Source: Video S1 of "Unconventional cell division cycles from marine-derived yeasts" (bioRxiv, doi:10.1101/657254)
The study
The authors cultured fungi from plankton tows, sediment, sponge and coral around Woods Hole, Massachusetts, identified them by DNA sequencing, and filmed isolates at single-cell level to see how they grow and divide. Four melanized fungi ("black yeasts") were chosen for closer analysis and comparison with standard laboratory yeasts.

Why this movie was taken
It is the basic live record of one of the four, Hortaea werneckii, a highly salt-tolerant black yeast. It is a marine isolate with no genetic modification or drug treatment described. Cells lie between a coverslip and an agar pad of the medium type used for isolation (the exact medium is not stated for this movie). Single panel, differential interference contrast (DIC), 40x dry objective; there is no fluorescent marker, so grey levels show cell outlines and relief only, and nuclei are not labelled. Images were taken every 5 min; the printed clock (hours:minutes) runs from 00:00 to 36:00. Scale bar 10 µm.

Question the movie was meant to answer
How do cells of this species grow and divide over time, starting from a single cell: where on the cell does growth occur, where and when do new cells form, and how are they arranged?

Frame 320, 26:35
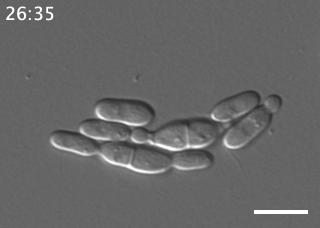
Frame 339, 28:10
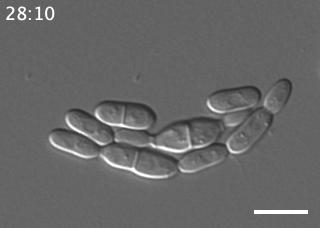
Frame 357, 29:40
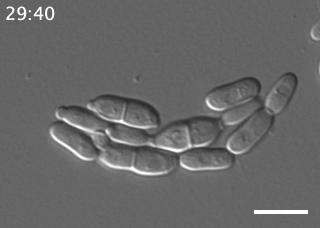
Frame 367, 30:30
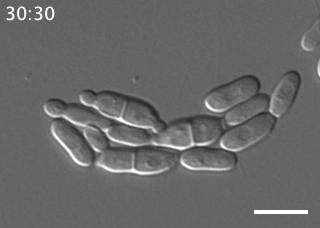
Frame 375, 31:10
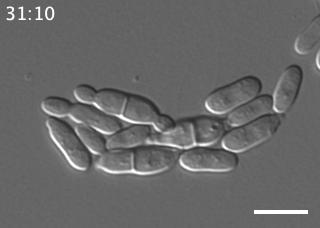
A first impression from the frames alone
Some cells bud without a visible medial septum, so fission is not a required step. Seen: three cells form polar buds with no resolvable mid-cell wall, and still show none at 36:00 although septated neighbours at similar angles show theirs. Siblings in the same microenvironment take different routes. Inference: an unseptated cell would have to send a nucleus through the bud neck in its first division, whereas a septated cell first splits two nuclei at mid-cell, so the spindle may have two alternative positions. Founder age, medium exposure or cell size at commitment could decide the route.

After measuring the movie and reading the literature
Some young cells bud without first splitting
In this salt-loving black yeast, 3 of the 8 bud-born cells whose first step could be followed made a bud of their own with no visible wall across their middle, an outcome the paper's own division tree already counts in 28 of 52 cases.

The deciding test, a wall stain with a nuclear marker, cannot be run on this movie. What follows rests on DIC outlines.

Hortaea werneckii is described as a yeast that builds a wall across its middle and then buds from its ends. The first reader noticed cells that bud with no such wall. That is correct, but the source paper already counts it.

I followed eight bud-born cells to their first step. Three budded first and five septated first. The founder's first right-hand bud (R1) sharpens at its free pole at frame 310 and carries a bud by 312. It starts a second bud from that pole at about 378-382. The founder's third left-hand bud (L3) buds at about 353-355, and the first rod released by the first daughter (DL1) at about 374-377. None shows a wall through 36:00.

DIC can hide a wall lying along the shear, here about 45 degrees, so I scored lines at mid-cell with septating neighbours as controls. Neighbours scored 2.0-6.9 before or at wall onset, with a nascent wall at 6.3, and 10-34 afterwards. The bud-first cells scored 2.1-8.0. Two R1 values, 8.0 and 6.7, exceed the nascent wall; they lie off-centre and do not persist. DL1 and partly L3 were poorly angled when they budded, and no wall was available for scoring at those angles. By 36:00 all three lie near angles where neighbours show clear walls.

The interpretation holds in part. These three bud-born cells needed no visible wall before their first bud. Starting cells differ: this founder septated, as did 139 of 139 in the paper. Two spindle positions cannot be seen here. The idea is plausible, since Figure 3B shows one fixed, budded mother with no visible wall and one nuclear signal in each body. Founder age, exposure and size are untested; both founder halves produced both kinds of daughter.

In Figure 3C, 28 of 52 lineages have a bud that buds again, drawn without a wall, and 24 have a bud that septates. The text times buds producing new buds, and Figure 3A prints frames of these cells. Only the summary cartoon and a later paper's paraphrase omit this.

What remains is small. R1's own bud septates at about 417-418, one lineage of one, whereas the paper saw two of two bud at that branch. Work on cell density was cited but could not be opened.

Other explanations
1. Wall present but hidden by DIC orientation, tilt or thinness. For: L3 and DL1 lay nearer the low-contrast direction at budding; two R1 scores exceed the nascent-wall value. Against: R1 was near best contrast at its first bud, and at 36:00 all three lie at angles where neighbours show walls. About 0.04 for R1, 0.10 for L3 and DL1.
2. Wall merely late. For: recording stops at 36:00 and DL1 is followed only about 5 h after budding. Against: R1 starts two buds over about 10 h with none visible. About 0.1 that one would have septated before its next bud; budding would still have come first.
3. The new sphere belongs to a neighbour. Against: buds grow from the outer poles in consecutive frames; the small sphere between L3 and L1 is read as L1's own next bud and not counted. About 0.02.
4. Founder age or media exposure decides. Not supported: both founder halves give both kinds (L1 and L2 septate, L3 buds; R1 buds, R2 septates) in no consistent birth order. Not excluded.
5. Size or growth at commitment decides. Weakly suggested, untested.

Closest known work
Nearest: source preprint 10.1101/657254 (opened, relevant sections read). Same phenomenon and same colony, with counts (28 of 52). Left as new: only the sibling pairing and one lineage order (see novel_case).
PMC10512279 (opened, passages read): strain EXF-2000 in 0.6 M NaCl lays a central wall, then buds at the poles; salt shifts the balance. It says daughters 'follow this same pattern of septation followed by budding', unlike 3 of 8 here and 28 of 52 in Figure 3C.
PMC11705896 (opened, passages read): restates septation then polar budding, depending on environment and density.
PMC10190654 and PMC13064199 (opened, passages read): cite Goshima 2022 for density-dependent division mode in H. werneckii and relatives.
Not opened: Goshima 2022 (not found in the collection) and the journal version PMC7076734 (not in the open collection).

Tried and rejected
Hidden-wall artefact: line score with septating neighbours as controls; rejected for R1, unlikely but not excluded for L3 and DL1, because no wall was available for scoring at their steep angles.
Repeated frames: no identical consecutive frames (minimum mean difference 1.30 grey levels); the largest jumps, near frames 376, 379, 397 and 413-416, fit colony shifts but were not analysed further.
Repeat in other movies: none of this species. S3 shows A. pullulans budding without walls and S5 shows walls in P. salicorniae; neither tests the claim.
Contradiction with '139 of 139 septate first': only apparent; that box covers starting cells, and daughters are counted later in the tree.
Size or age rule: too few cells and hand-traced ends; not claimed.

